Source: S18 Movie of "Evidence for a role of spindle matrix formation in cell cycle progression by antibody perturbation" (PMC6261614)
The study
The authors film fluorescently tagged proteins in living syncytial Drosophila embryos, in which many nuclei share one cytoplasm. They study the spindle matrix, a membrane-less protein assembly that embeds the mitotic spindle, and its relation to cell cycle proteins and membranes. Embryos are untreated or injected with drugs, antibodies or dextran.

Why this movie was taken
It is part of the section on endoplasmic reticulum (ER) and the nuclear/spindle region, here with microtubules depolymerised. The embryo expresses Pdi-GFP (green; protein disulfide isomerase, an ER-lumenal protein) and was injected with colchicine and 70 kDa Dextran-TRITC (red). An intact nuclear envelope is a barrier to molecules this large, so the dextran is used to monitor its permeability. Confocal time-lapse; three panels of the same field, judged from the colours: merge (left), green (middle), red (right). The printed clock runs from 0 to 3 min 9 s over 64 frames, about 3 s apart. No scale bar is given.

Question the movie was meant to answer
Without polymerised microtubules, where are the ER membranes and the dextran relative to the nuclear space over time?

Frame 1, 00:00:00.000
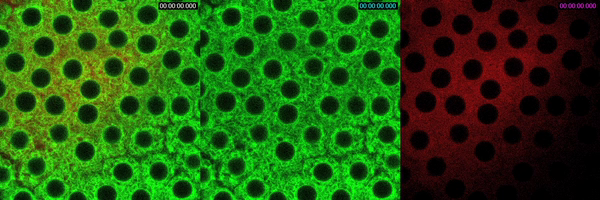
The syncytial embryo keeps many nuclei in one shared cytoplasm, each wrapped in a nuclear envelope that is continuous with the ER. In normal divisions here, mitosis is semi-closed: the envelope first opens near the spindle poles, while ER-derived membranes persist around the spindle, and microtubules help to shape and organise these membranes. Colchicine binds tubulin and prevents its polymerisation, so no spindle should form. The experiment therefore asks whether the nuclei still become permeable on schedule, and whether the ER then invades the former nuclear space or stays outside it, as it might if a non-microtubule spindle matrix held it back.

At this moment the nuclei are sealed, in interphase or perhaps early prophase; without a chromatin marker the two cannot be told apart. The 70 kDa dextran fills the cytoplasm but stops sharply at each round nucleus, so the permeability barrier is intact. Pdi-GFP reports a dense ER meshwork between the nuclei, with a brighter rim around many of them and almost no signal inside. Dextran weakens toward one side of the embryo, probably because it has spread unevenly from the injection site, so later entry will be easiest to judge where the cytoplasm is well loaded.

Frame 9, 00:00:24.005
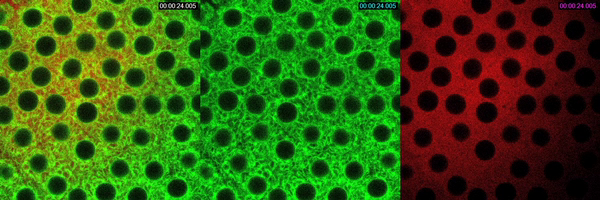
The nuclei keep their permeability barrier over these 24 seconds, while the surrounding cytoplasm is still filling with tracer. The 70 kDa dextran brightens between them by about half and reaches further into the poorly loaded side, as expected if it is still diffusing from the injection site. Every nucleus remains a round void even as the dextran outside rises, which makes exclusion more convincing than at the start.

The nuclei on opposite sides move inward, drawing the array together by about 5% along one axis and 2% across it; the cortex may be settling after injection or contracting. The ER between them looks coarser, with thicker, curved strands, and the dark clefts between some nuclear territories largely disappear. Most of the cleft loss comes in a single step at 0:09 along with a change of focal plane, so neither change is good evidence that the ER has reorganised. Membrane gathering before mitosis, or relaxation as colchicine removes microtubule tracks, remains possible. Pdi-GFP shows no ER invasion of the nuclei.

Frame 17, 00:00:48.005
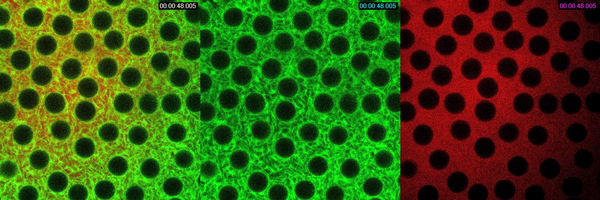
The nuclei are still sealed 48 seconds in, so the embryo has not yet reached the permeability change that this experiment is waiting for. The 70 kDa dextran continues to spread into the poorly loaded side, yet every nucleus there stays a dark, round void. Most nuclei blurred and seemed to shrink until about 0:36, then became sharp, larger and fully dark again within a few seconds; that abrupt, shared reversal fits a change in focal plane, not swelling, leakage or resealing.

Pdi-GFP still reports a continuous ER network of curved strands between the nuclei and a rim around each one, with no membrane inside. The patchy, coarse look was strongest while the nuclei were blurred and has since eased, so coarsening is weak evidence for mitotic gathering. The nuclei keep drifting inward, mostly from one side, and the ER between them moves along, as expected if the cortical cytoplasm is shifting as a whole.

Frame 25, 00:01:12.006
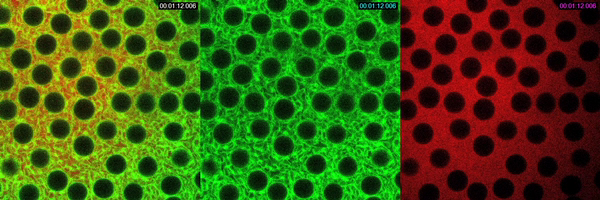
The nuclei still hold their permeability barrier at 72 seconds, so the embryo shows no sign yet of the mitotic opening. The 70 kDa dextran keeps loading the poorer side, yet almost all the nuclei stay dark and round, at about their earlier size. A few scattered nuclei have softer edges and a faint Pdi-GFP haze. They lie beside sharply dark neighbours and show no clear matching rise in dextran, so they are more likely cut near their top or bottom, with ER above or below contributing signal, than beginning to leak.

Pdi-GFP still reports a connected network of curved ER strands and rims around the nuclei. If colchicine has already removed the microtubules, which this movie cannot show directly, the interphase-like ER does not need them to hold together over this minute; existing membrane connections, and perhaps actin, could maintain it. The slow inward drift continues, with nuclei and surrounding ER moving together.

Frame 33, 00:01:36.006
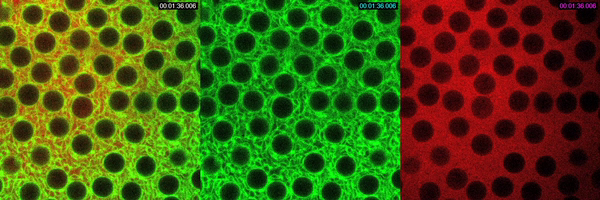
The nuclei begin to lose their permeability barrier, most likely as the embryo enters mitosis. The 70 kDa dextran first rises very faintly inside a few nuclei at about 1:15 to 1:21, in many by 1:24 to 1:27 and in nearly all by 1:33, and keeps climbing. By 1:36 the interiors hold about a quarter of the cytoplasmic level, with a range of roughly 10 to 40%, so exchange is only partial and its timing differs between nuclei. Entry is most advanced toward the well-loaded side.

Pdi-GFP shows the ER still outside, with rims intact and nuclei round and essentially unchanged in size. This mismatch argues against a focus shift and suggests that the envelope becomes leaky without wholesale membrane loss. Mitotic kinases probably dismantle nuclear pore complexes, as known from other work. The dextran looks fairly even within each nucleus, but it would diffuse across one in seconds, so 3-second sampling cannot locate the openings. If colchicine has worked, the leak does not need microtubules to tear the envelope.

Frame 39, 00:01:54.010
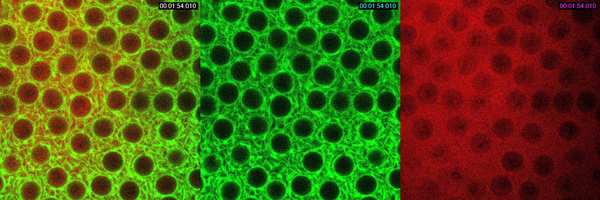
The nuclei lose most of their barrier to 70 kDa dextran, and the ER still does not follow it in. Dextran climbs steadily over 18 seconds from about a quarter to about 70% of the local cytoplasmic level; the most advanced nuclei pass 80%, and the slowest are near half. Nuclei on the well-loaded side reach the halfway point first, from about 1:38, and the last follow at about 1:54, while adjacent nuclei typically differ by only about 2 seconds. The opening therefore looks graded across the embryo, as a mitotic wave would be, though a graded effect of the injection could also set the order.

As dextran fills the nuclei, small irregular dark patches become visible inside several of them. These are probably condensing chromosomes excluding the large dextran, which would support mitotic entry, but there is no chromatin marker to confirm it.

Pdi-GFP still outlines round, ER-free spaces of unchanged size. ER exclusion therefore outlasts the permeability barrier, apparently without a spindle if colchicine has worked. A non-microtubule matrix could hold membranes back, but a persistent, leaky envelope would also explain it.

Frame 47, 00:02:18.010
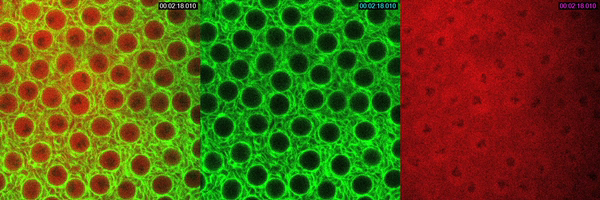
The nuclei finish losing their barrier to 70 kDa dextran, while the ER stays outside. The lagging nuclei, mainly toward the poorly loaded side, fill over about 12 to 15 seconds, and by 2:06 to 2:12 dextran is nearly level with the local cytoplasm across the field. The round nuclear outlines vanish from its signal, and by 2:18 some spaces already appear very slightly brighter than their surroundings.

Each filled nucleus generally retains one or a few small, irregular dextran-poor clumps, often off-centre. Their persistence strengthens the reading of condensed chromosomes, and they resemble the irregular, off-centre masses of labelled histone in this study's other colchicine-treated embryo; without microtubules, a normal metaphase plate would not be expected.

Pdi-GFP still shows round, ER-free spaces, now with brighter, sharper rims and more curved strands running alongside some of them, so membranes are probably gathering there. The spaces have begun to shrink, by about 6% in area since dextran filled most of them. Free dextran entry shows that ER exclusion does not require a sealed envelope, but a porous membrane shell could still keep ER out, alone or with a spindle matrix.

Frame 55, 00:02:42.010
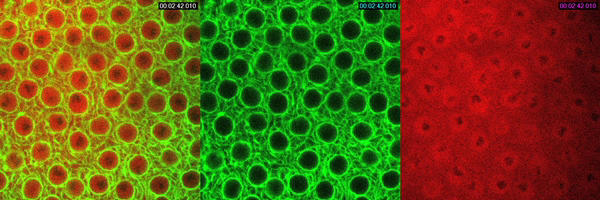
The 70 kDa dextran now becomes slightly more concentrated in the former nuclear spaces than in the cytoplasm, and these spaces contract. The excess grows from about 3% at 2:18 to about 9% by 2:36 to 2:42, so most spaces now stand out as faint discs around the dextran-poor clumps. This probably reflects accessible volume, because ER and other organelles occupy part of the cytoplasm while the nuclear space is free of them; weak retention by a matrix is also possible. In other work on colchicine-treated embryos, free tubulin reached about 1.6 times the outside level (PMC4114980), so dextran is not gathered in that way.

Pdi-GFP still reports no ER strands inside. The spaces stay nearly round but lose nearly a tenth of their area, while their ER rims become brighter and more continuous as the ER between nuclei dims, which supports perinuclear gathering. Sharp rims argue against a focus shift alone; lost tension in a leaky envelope or a contracting matrix could shrink the spaces. The clumps persist as irregular, often off-centre bodies without forming a plate, as expected of condensed chromosomes lacking a spindle. ER exclusion has now outlasted dextran equalisation by about 30 seconds, but a porous membrane shell and a matrix remain indistinguishable.

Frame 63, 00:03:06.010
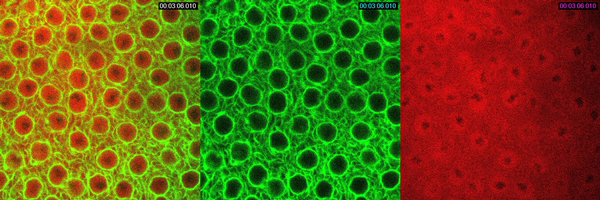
The permeabilised nuclei remain open to 70 kDa dextran and closed to ER strands, but their spaces keep contracting. The dextran excess inside holds at about 8 to 9% without growing, which fits an equilibrium set by accessible volume better than continued accumulation, though weak retention by a matrix remains possible. The dextran-poor clumps stay irregular and form no plate, so the probable chromosomes remain condensed in an apparently spindle-free, arrested-like state; the movie is too short to show a true arrest.

Pdi-GFP rims remain continuous at this resolution and brighten further, with curved ER strands alongside. The spaces are now about 20% smaller in area than when dextran was entering, and some look flattened or angular. A leaky envelope that is no longer taut would explain both, as would contraction of a matrix, which other work reports in colchicine-treated embryos (PMC4114980). A faint, unresolved Pdi-GFP haze has risen inside; as the spaces shrink, membranes above and below probably contribute more, but a little fine ER cannot be excluded.

ER exclusion has now outlasted dextran equalisation by nearly a minute. If colchicine worked, microtubules are not needed to maintain it. That is compatible with a spindle matrix, but a porous envelope could do the same; distinguishing them needs envelope and matrix markers.

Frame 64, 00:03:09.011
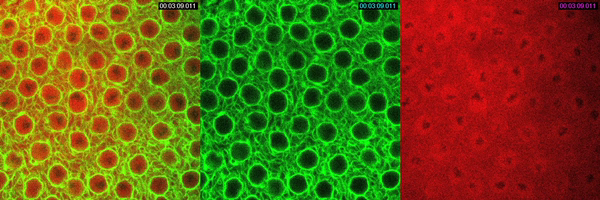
The permeabilised nuclei hold their state over these last three seconds: 70 kDa dextran stays inside, still slightly above the cytoplasm in well-loaded areas and around the same dextran-poor clumps, while Pdi-GFP shows no ER entering. The larger perinuclear strands and the rims keep their places. Finer strands between nuclei shift a little, as expected of ER that remains mobile, though a change this small could also be noise or focus. One or two rims change slightly in outline without opening or shrinking.

The movie therefore ends with the two barriers uncoupled: the nuclei have become permeable to large molecules, probably on entering mitosis, yet ER remains outside for about a minute afterwards. If colchicine removed the microtubules, neither step needs them. A spindle matrix or a porous envelope could maintain the exclusion, and this movie cannot choose between them.

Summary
In this syncytial embryo, each nucleus has an envelope that blocks large molecules and is continuous with the surrounding ER. From 0:00 to about 1:15, 70 kDa dextran spreads through the cytoplasm but stays out of the nuclei, and Pdi-GFP reports ER rims and a network between them. Dextran first rises very faintly in a few nuclei at 1:15 to 1:21 and in nearly all by 1:33, reaches half the cytoplasmic level between 1:38 and 1:54, and is nearly level across the field by 2:06 to 2:12. The well-loaded side leads; adjacent nuclei differ by about 2 seconds. This is probably mitotic entry, when kinases are known from other work to dismantle nuclear pores. Dextran-poor clumps, probably condensed chromosomes, appear by 1:54 and form no plate. Dextran then slightly exceeds the cytoplasmic level inside the former nuclei, by about 9% from 2:36, perhaps because organelles leave less accessible volume outside. ER rims brighten while the spaces shrink by about 20% in area, some becoming angular; no ER strands are seen inside to 3:09.

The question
Dextran is outside the nuclei until about 1:15, enters progressively, and is inside and slightly enriched by 2:42. ER membranes remain around the nuclear space throughout, without visible invasion, for about a minute after dextran equalises; a faint late haze inside is probably from membranes above and below. The movie answers the location question clearly for this focal plane: 0:48 shows both excluded, 1:54 shows dextran entering, and 2:42 and 3:09 show dextran inside with ER outside. It answers the mechanism only partly. Tubulin is not imaged here, so microtubule loss is assumed, although the study's colchicine-treated embryo with labelled tubulin shows no spindles and tubulin concentrated in the nuclear space. Continued ER exclusion is compatible with a spindle matrix, but a porous persistent envelope would also explain it.

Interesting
First, the nuclear array contracts: along one axis, nuclei near opposite edges approach each other by roughly a fifth, but by only about 4% across it, and the movement nearly stops after 2:42. Actomyosin contraction linked to the cell cycle is possible, but so is settling after injection. I am confident of the movement, not its cause. Image myosin, and compare buffer injection with Rho-kinase inhibition.

Second, the spaces hold their size while dextran enters, then shrink by about a fifth in area once it has equalised. Every tracked space shrinks, and rims stay sharp, so a focus drift is an unlikely sole cause. Lost tension in a leaky envelope or contraction of a matrix, which other work reports after colchicine (PMC4114980), could explain it. I am fairly sure of the shrinkage, not its cause. Image lamin, an inner nuclear membrane protein and a matrix protein in three dimensions, then disrupt each.

Third, nuclei open in a graded order across the field, over about 16 seconds, despite sharing cytoplasm. This could reflect a mitotic wave of Cdk1 activity, but the order also follows dextran loading, so an injection effect is possible; I am moderately sure of the gradient. Combine uniform dextran loading with a Cdk1 sensor and a labelled nucleoporin.

